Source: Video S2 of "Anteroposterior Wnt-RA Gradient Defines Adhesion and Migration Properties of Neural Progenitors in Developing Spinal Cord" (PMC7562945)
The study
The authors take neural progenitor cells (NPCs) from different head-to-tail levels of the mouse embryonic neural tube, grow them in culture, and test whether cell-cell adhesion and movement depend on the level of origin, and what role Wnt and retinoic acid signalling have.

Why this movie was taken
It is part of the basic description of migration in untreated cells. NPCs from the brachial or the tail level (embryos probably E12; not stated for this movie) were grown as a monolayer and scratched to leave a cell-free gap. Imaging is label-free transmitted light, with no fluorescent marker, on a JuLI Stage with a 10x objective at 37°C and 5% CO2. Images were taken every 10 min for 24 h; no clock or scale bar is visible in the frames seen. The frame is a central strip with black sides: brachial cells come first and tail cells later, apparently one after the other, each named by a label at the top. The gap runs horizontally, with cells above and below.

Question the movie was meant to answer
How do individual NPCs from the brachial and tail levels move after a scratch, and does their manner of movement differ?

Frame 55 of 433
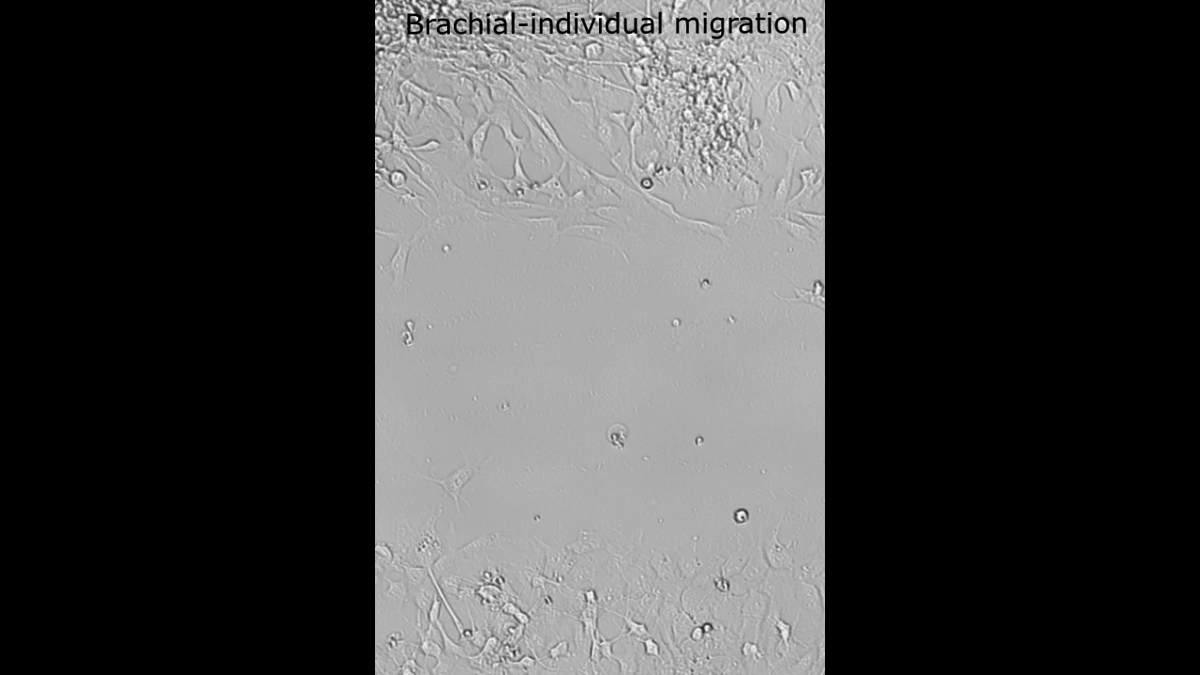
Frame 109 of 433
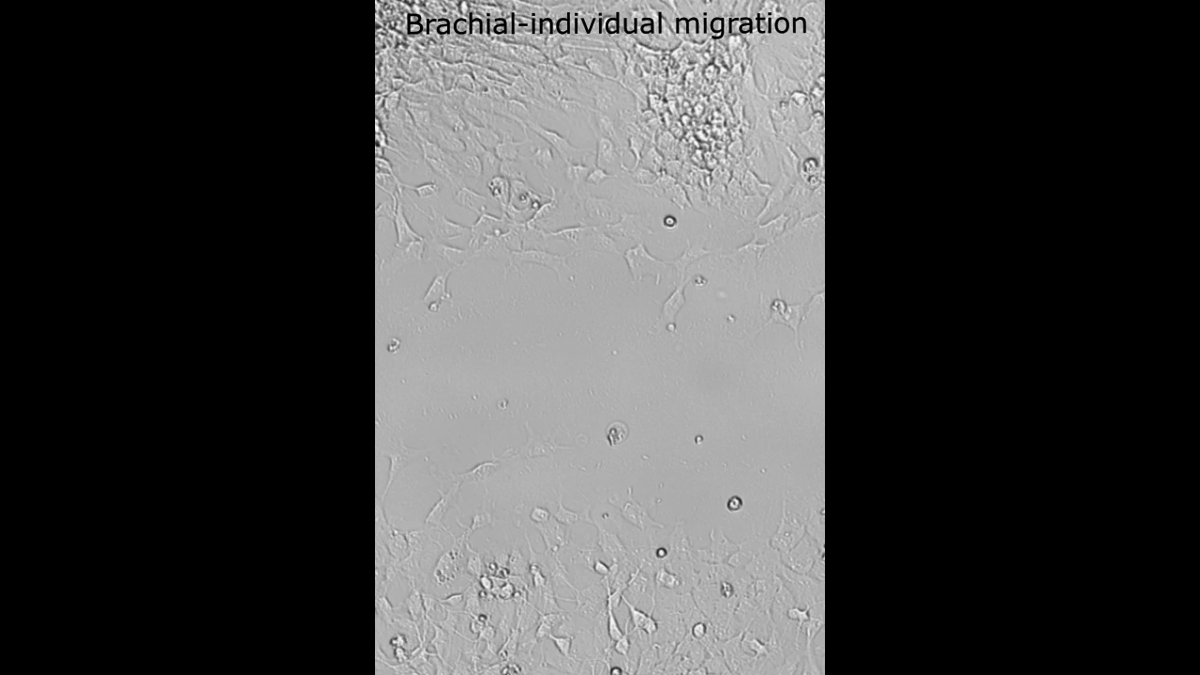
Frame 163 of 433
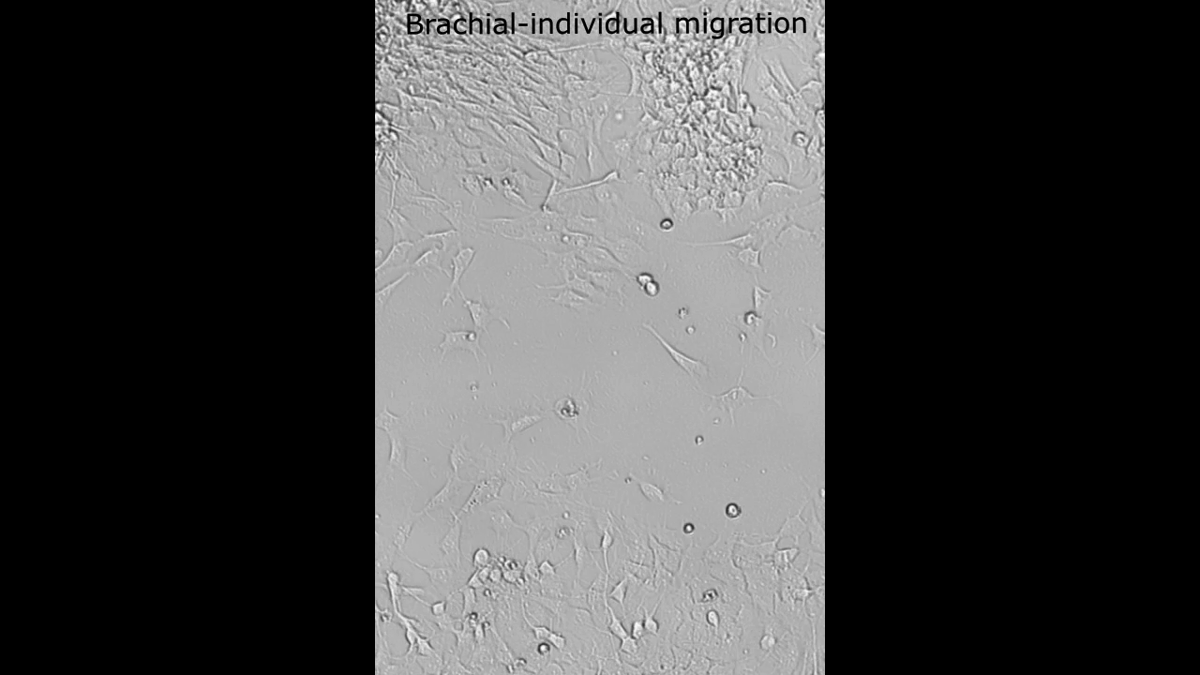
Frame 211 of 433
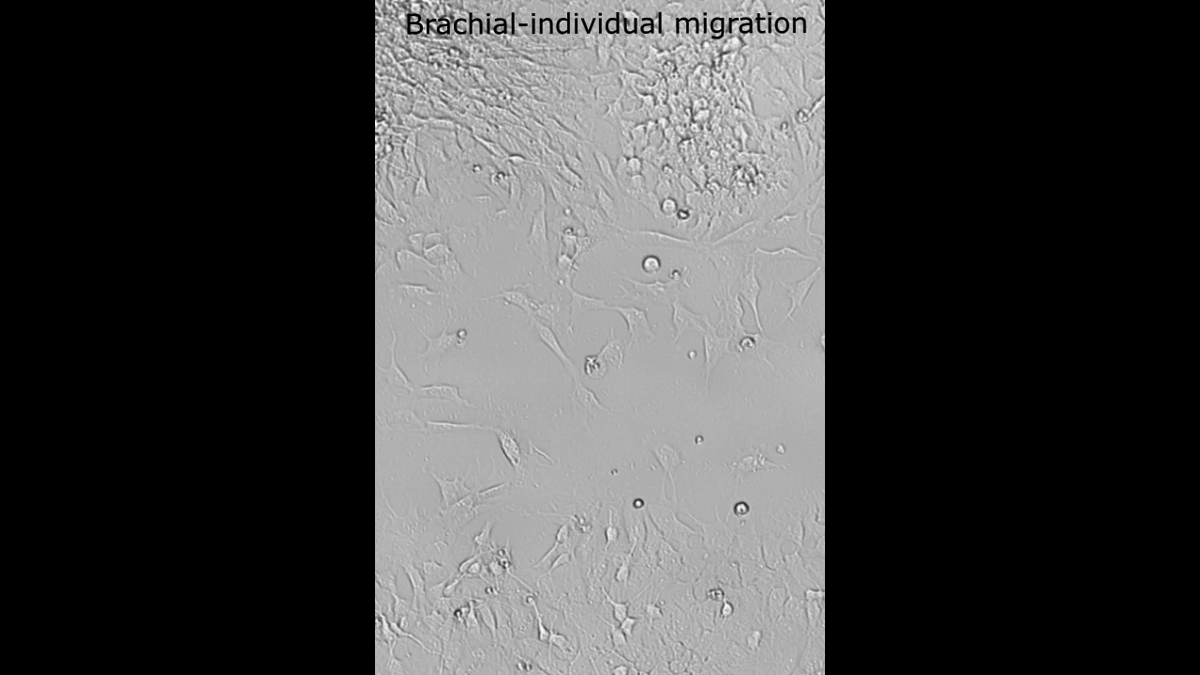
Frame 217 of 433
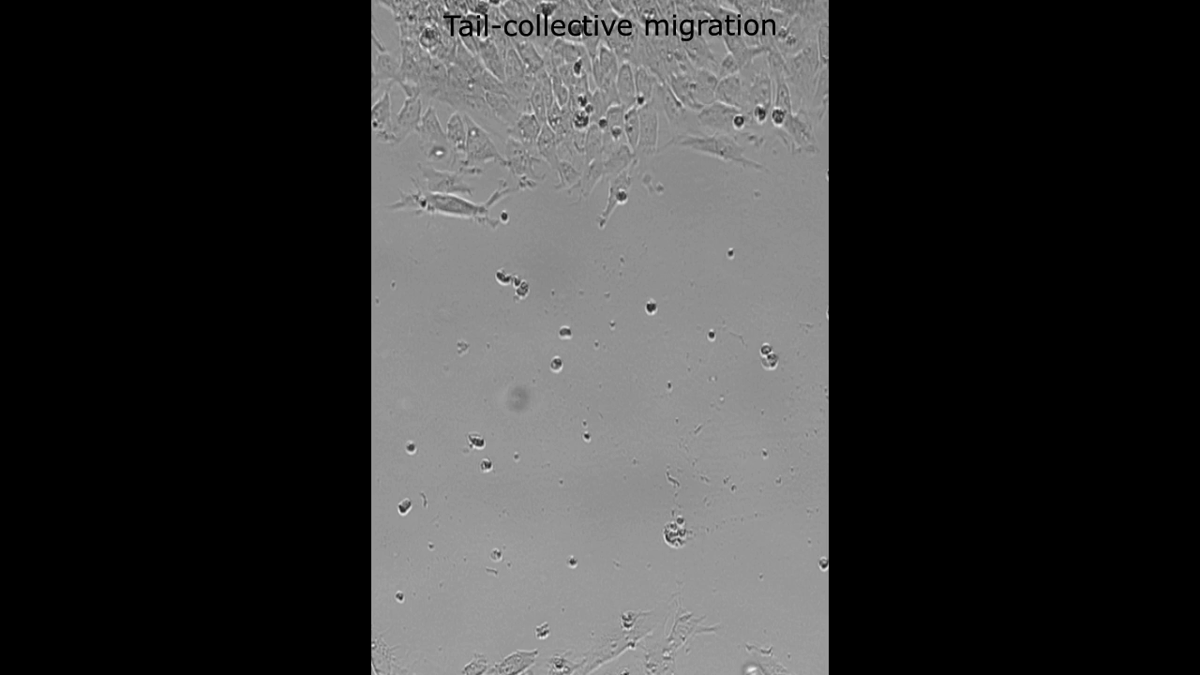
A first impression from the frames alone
A coherent, sheet-like edge spreads from the clump inside the culture labelled individual migration. Seen: around frames 55-74 the clump edge is a row of short cells and processes pointing into the gap. From about frame 122 it becomes a broad apron of flat, contiguous, polygonal cells, and by frames 195-211 it has widened and moved slightly forward with few gaps, while spread cells a short distance away scatter. Inference: cells from one level may use both modes, so local state, density or lineage could set the mode as much as level of origin. The clump may retain neuroepithelial junctions. The advance is small, and piled cells settling onto the substrate could look similar.

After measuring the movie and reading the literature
One brachial clump keeps a contiguous, slowly spreading edge
In a culture shown as an example of neural progenitors moving one by one, one packed clump spreads slowly with its edge cells side by side while cells nearby scatter, but the movie cannot show that the edge cells move together.

The decisive test, whether edge cells keep their neighbours, cannot be run on this movie, and the nearest substitute came out against collective motion. Neighbour correlation at the late clump edge was 0.03, below the 0.16 of the scattered cells. That method is weak, since the tail sheet reaches only 0.29, so it does not refute cohesion either.

What is seen is narrower than the first reader's claim. In one brachial field, one of two packed clumps keeps a mostly contiguous fringe of short or polygonal cells while flat cells wander in front. The file holds only 36 distinct brachial images, each repeated six times. The clump's lower edge moves about 35-40 px and its textured area grows by 37-39%, almost all late. Some edge measures retreat before they advance. Whole-field shifts are 2 px or less, although one of two landmarks is lost late. The fringe is there from the start, so no abrupt apron appears at frame 122.

Counting by eye, I saw no clear detachment in 17 late intervals, but one probable separation between images 3 and 5. With one front measure, the clump gains 48 px, the scattered left part of the border 48 px, the lower brachial border 49 px and the tail front 216 px. The clump is therefore not a faster, tail-like front.

The plainest reading is a crowded colony flattening and perhaps dividing. Its cause is inferred, not tested. The second packed clump, at the left, loses its form or leaves the field by about image 8, which speaks against packing as a sufficient cause. Retained junctions, different cell kinds and confinement by arc-shaped cells stay open. Chiron-treated brachial cells also show a contiguous fringe, but drug and density are confounded.

The paper says leading brachial cells are relatively isolated from their colony, and Fig. 3F shows clustered, beta-catenin-positive followers. Fig. S2C instead shows an open brachial network with N-cadherin one hour after scratching, and Fig. S4G tracks are not split by density. So the paper holds part of this. Density effects on progenitor state are known in human cells. What is left as new is one clump's time course, worth a caution that fields be matched for density, and no more.

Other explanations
(1) Junction-based cohesive collective migration of a more neuroepithelial clump (about 15%). For: contiguous fringe, 0 clear detachments in 17 late intervals, usually a clear strip in front. Against: late neighbour correlation 0.03, 1 probable early separation, advance no larger than the scattering brachial borders, left clump differs, no marker. The velocity test is weak: it recovers a rigid 5 px shift (1.00) but the tail sheet scores only 0.27-0.29 against 0.16-0.17 for scattered cells.
(2) Different cell kinds: packed progenitors or neuroblasts against flat glial-like or mesenchymal cells (about 12%). For: scattered cells are larger, flatter, sometimes arc-shaped. Against: nothing tested; no stain of this field.
(3) Imaging or segmentation effect (about 8%). For: thresholds disagree early, rounded debris near the edge, one landmark lost. Against: whole-field shifts at most 2 px and the change is visible by eye.
(4) Confinement by arc-shaped cells in front: a possible contributor, seen bowing round the clump at images 5-26, untested; no separate share.

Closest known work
Nearest opened: PMC7562945 (source). Same culture; brachial cells leave a colony, with clustered followers in Fig. 3F. Left as new: only the time course of one brachial clump whose edge stays mostly contiguous while it spreads.
PMC9179342 (opened, passages): plating density changes Wnt, cadherin and Hippo-related expression in human NPCs. Same: contact alters NPC state. Differs: human, no migration mode.
PMC7200163 (abstract only): Pp1 sets collective against single-cell mode in Drosophila border cells. Differs: organism, in vivo.
PMC12077783 (abstract only): simulated cluster motion from randomly moving cells with a cohesion gradient. Differs: theory.
PMC4994501 (abstract only): general review of collective migration.
Eight searches found no paper on mixed modes in one brachial NPC scratch culture; that is a limited search.

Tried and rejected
Unfiltered patch velocimetry: neighbour correlations near the shuffled null in most regions, tail sheet included, highest in scattered cells (0.15). Filtered version: passes a rigid-shift control but weakly separates tail sheet from scattered cells; the clump edge scores 0.20 early and 0.03 late. Automatic clear-strip width: failed, 1 px everywhere, so detachment counts are by eye, unblinded. Neighbour-exchange count: not possible at about 40 min steps. First script failed on a missing module. No micrometre conversion; no scale bar. My earlier statement that no fringe cell leaves is narrowed: one probable early separation was found on rechecking. My earlier drift statement (two landmarks) is narrowed to one late landmark plus the whole-field test.

